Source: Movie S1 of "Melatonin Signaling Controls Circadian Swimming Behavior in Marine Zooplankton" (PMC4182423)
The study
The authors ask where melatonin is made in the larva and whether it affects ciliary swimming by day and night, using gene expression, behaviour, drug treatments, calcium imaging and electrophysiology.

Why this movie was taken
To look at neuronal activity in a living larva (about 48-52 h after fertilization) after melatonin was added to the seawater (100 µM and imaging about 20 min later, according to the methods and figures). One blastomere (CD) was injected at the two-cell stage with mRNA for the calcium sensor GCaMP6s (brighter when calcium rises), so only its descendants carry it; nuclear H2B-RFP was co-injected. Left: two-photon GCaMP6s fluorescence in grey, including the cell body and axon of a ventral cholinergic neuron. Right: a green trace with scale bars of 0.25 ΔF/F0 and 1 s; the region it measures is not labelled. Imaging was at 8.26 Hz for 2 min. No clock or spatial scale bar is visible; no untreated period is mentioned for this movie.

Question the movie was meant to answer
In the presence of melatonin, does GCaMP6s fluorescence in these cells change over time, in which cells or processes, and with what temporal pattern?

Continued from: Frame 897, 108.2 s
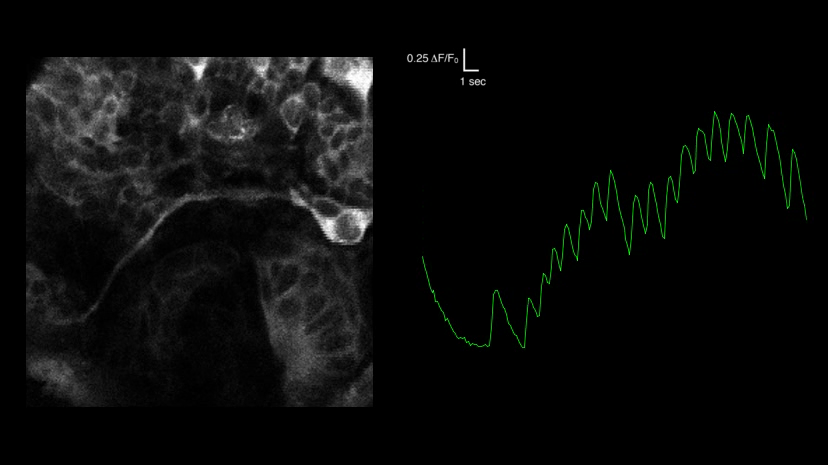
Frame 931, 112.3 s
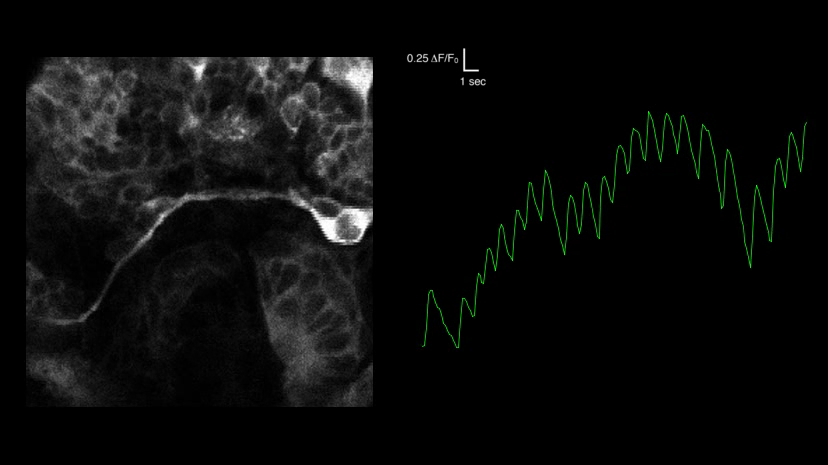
The cholinergic neuron does not enter a pause; its slowing reverses and somatic calcium climbs back almost to its recent peak. The longest gap is about 1.8 s, dropping calcium to its lowest trough since about 93-94 s. Four new rises then begin, about 1.3, then 0.9-1.0 s apart, and calcium again brightens the axon to its far end. This supports a brief dip, though deeper than the one near 67 s, with rhythm slowing and recovering over a few bursts.

The first two rises reach about 0.8-0.9 ΔF/F0, then shrink to 0.5 or so as calcium climbs. They exceed the 0.6 rise after the long pause, so channel recovery alone cannot explain burst size. Cooperative GCaMP6s responding most steeply at intermediate calcium fits, though stronger bursts are possible.

The ring-like neighbour stays comparatively dim, so this dip, too, occurs without its switch. From about 110 s a short process joining the tract at the axon's bend roughly doubles in brightness, smoothly and without the neuron's burst rhythm, so it is more likely another neuron's neurite than a branch of this axon.

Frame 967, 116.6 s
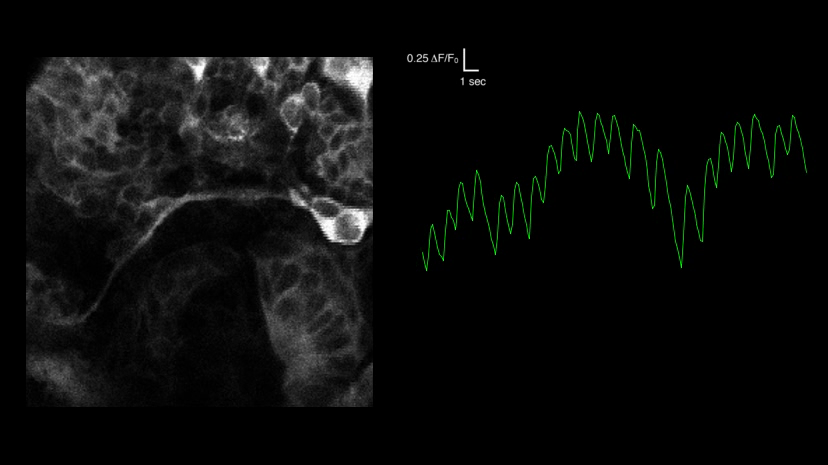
The cholinergic neuron keeps bursting near the top of its calcium range, with entry and clearance roughly balanced. Three new rises bring the soma back to its peak of around 103-106 s. They start about 1.1, 1.5 and 1.0 s apart; the longer gap deepens one trough, and the next burst refills it. The two rises of about 0.5 ΔF/F0 start from lower troughs and the last, about 0.4, from a higher one, consistent with the compression discussed earlier. The soma is now decaying, and the far axon dims first. Only about 1.1 s have passed since the last onset, so this is not a pause.

The process at the axon's bend peaks near 114 s and then fades while the neuron keeps bursting, so it has its own time course. The ring-like neighbour becomes clearer from about 114 s, and a small cell and a ring-shaped cell above the soma brighten by 115-116 s. If this is real activation, partial activity in that group can coexist with cholinergic bursting, which weakens strict alternation. A slight focus shift could also sharpen several cells at once, and whether a full switch follows is not yet visible.

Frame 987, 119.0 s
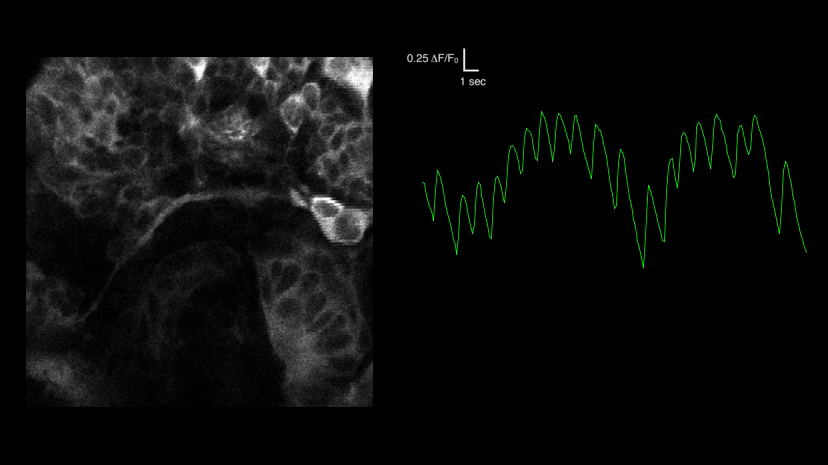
The cholinergic neuron slows sharply while the ring-like cell touching it switches on again, much as at 82 s. After a gap of about 1.9 s it fires one more burst, near 117.5 s, lifting somatic calcium by about 0.7 ΔF/F0, so the burst itself is strong. Calcium then falls below every trough since about 109 s, and the axon dims with it.

The ring-like cell starts its steep rise with this burst, as it did at 81.4 s, is clearly bright by 118.2 s and rivals or outshines the fading soma by 119.0 s. Other cells do not sharpen comparably, which argues against the focus shift I raised at 116.6 s. The long gap comes before this strong brightening, so a simple account in which the cell's switch starts the slowing is less likely; a shared circuit input could drive both, although its weaker activity from 114 s could already have inhibited the neuron.

Only about 1.5 s has passed since the last onset, so a full pause is not shown. This second switch-on makes recurring opposite states more convincing, but their link to melatonin remains untested here.

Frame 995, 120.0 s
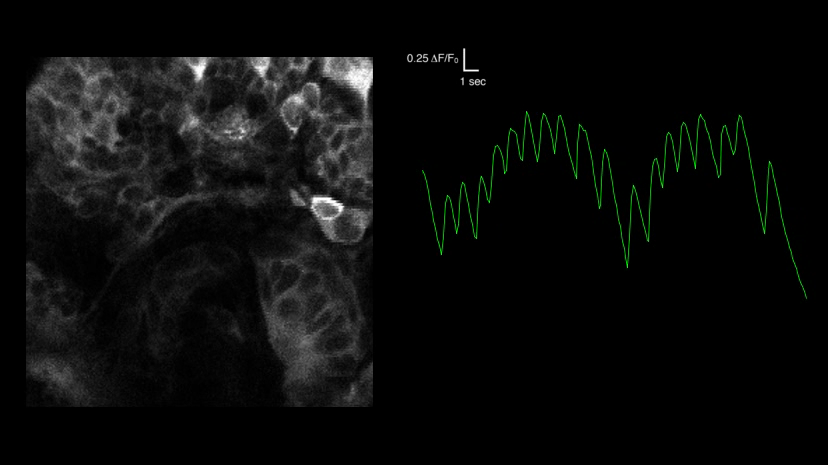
The cholinergic neuron stays silent to the end of the movie while the ring-like cell touching it becomes brighter still. No burst follows the one near 117.5 s, a gap of about 2.5 s and the longest since the pause that ended at 88 s. Somatic calcium falls smoothly below the deep trough near 109 s, and the fall begins to slow, as expected when clearance continues without new entry. The axon fades more than halfway toward its level in that pause. This looks like the start of a second long pause, but the recording stops too soon to show its length.

The median neuropil stays bright, so signal is not failing generally. Over two minutes in melatonin, this neuron fired rhythmic bursts, mostly 1-1.5 s apart, broken by pauses; two slowdowns coincided with its neighbour switching on. Shared input or inhibition could explain that opposition. Without an untreated period or visible cilia, the movie cannot show that melatonin caused the rhythm or that it stopped swimming.

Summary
The ventral cholinergic neuron behaves as a rhythmic burster. Each calcium rise invades soma and axon almost together, as expected if spikes open calcium channels throughout the cell, and the axon then clears faster. The neuron makes about 80 rises in two minutes. Early rises spread from about 1 s to 5 s apart (0-15 s). The rhythm recovers and by 62.1 s is nearly regular at 1.0-1.3 s. Because clearance is slower than the bursts, calcium stacks, so small changes in rate move mean somatic calcium widely (dips near 67-70 and 109 s).

At about 82 s the neuron stops for about 7 s while the cell touching it brightens (83.8 s); thin strands beside the axon brighten and fade with that cell, not with the cholinergic axon. Bursting returns at 88 s and rebuilds the calcium level as the neighbour fades (101.9 s). The two reverse again at about 118 s, and the movie ends in a second silence (120.0 s). In other work cholinergic ciliomotor neurons drive ciliary arrests, mainly one head neuron, the MC cell, with a slow cycle of about a minute (PMC5531833). This pattern could therefore help close and reopen swimming, but no cilia are visible.

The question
Yes: calcium changes strongly and rhythmically with melatonin present. The movie answers this clearly for the cholinergic neuron, whose soma and axon show repeated sharp rises with slower decays, mostly 1-1.5 s apart and broken by pauses (trace and axon at 62.1, 83.8 and 101.9 s). The trace probably measures its soma. The answer is partial for other cells: the adjacent cell shows sustained activation near 82 and 118 s (83.8, 120.0 s), and the median neuropil, the head-edge cells and several single cells change slowly, without a trace. It does not show that melatonin causes the rhythm, because there is no untreated period and only one larva is shown.

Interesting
1. The cholinergic neuron and the adjacent cell take opposite states twice, and both times the neighbour's steep rise starts with the neuron's last burst. This could be inhibition or a shared input with opposite effects. Other work finds both serotonergic cells and one ventral cholinergic neuron active out of phase (PMC5531833). The opposition is fairly certain, the cause is not: pauses or dips near 12, 67 and 109 s came without the neighbour, though a small cell and a fibre brightened at the 67 s dip. Ablating or stimulating the neighbour, paired recording, tracing synapses by electron microscopy and transmitter labelling would test it.

2. Somatic rises mostly shrink when mean calcium is high and grow in the dips, yet are small after the long pause. Sensor nonlinearity probably contributes, while spikes per burst or calcium channel recovery may vary too. Confidence is moderate. Simultaneous electrophysiology and calcium imaging would separate these.

3. Two paired head-edge cells and the median neuropil brighten together by 35 s, without the fast rhythm. The paired cells stay elevated, but the neuropil loses almost half its brightness between 83 and 95 s, around the cholinergic pause, and recovers only after bursting is well under way. They may be sensory cells excited by the laser, or a slow modulatory circuit. Confidence is low. Varying laser power, imaging without melatonin and tracing their connections would help.

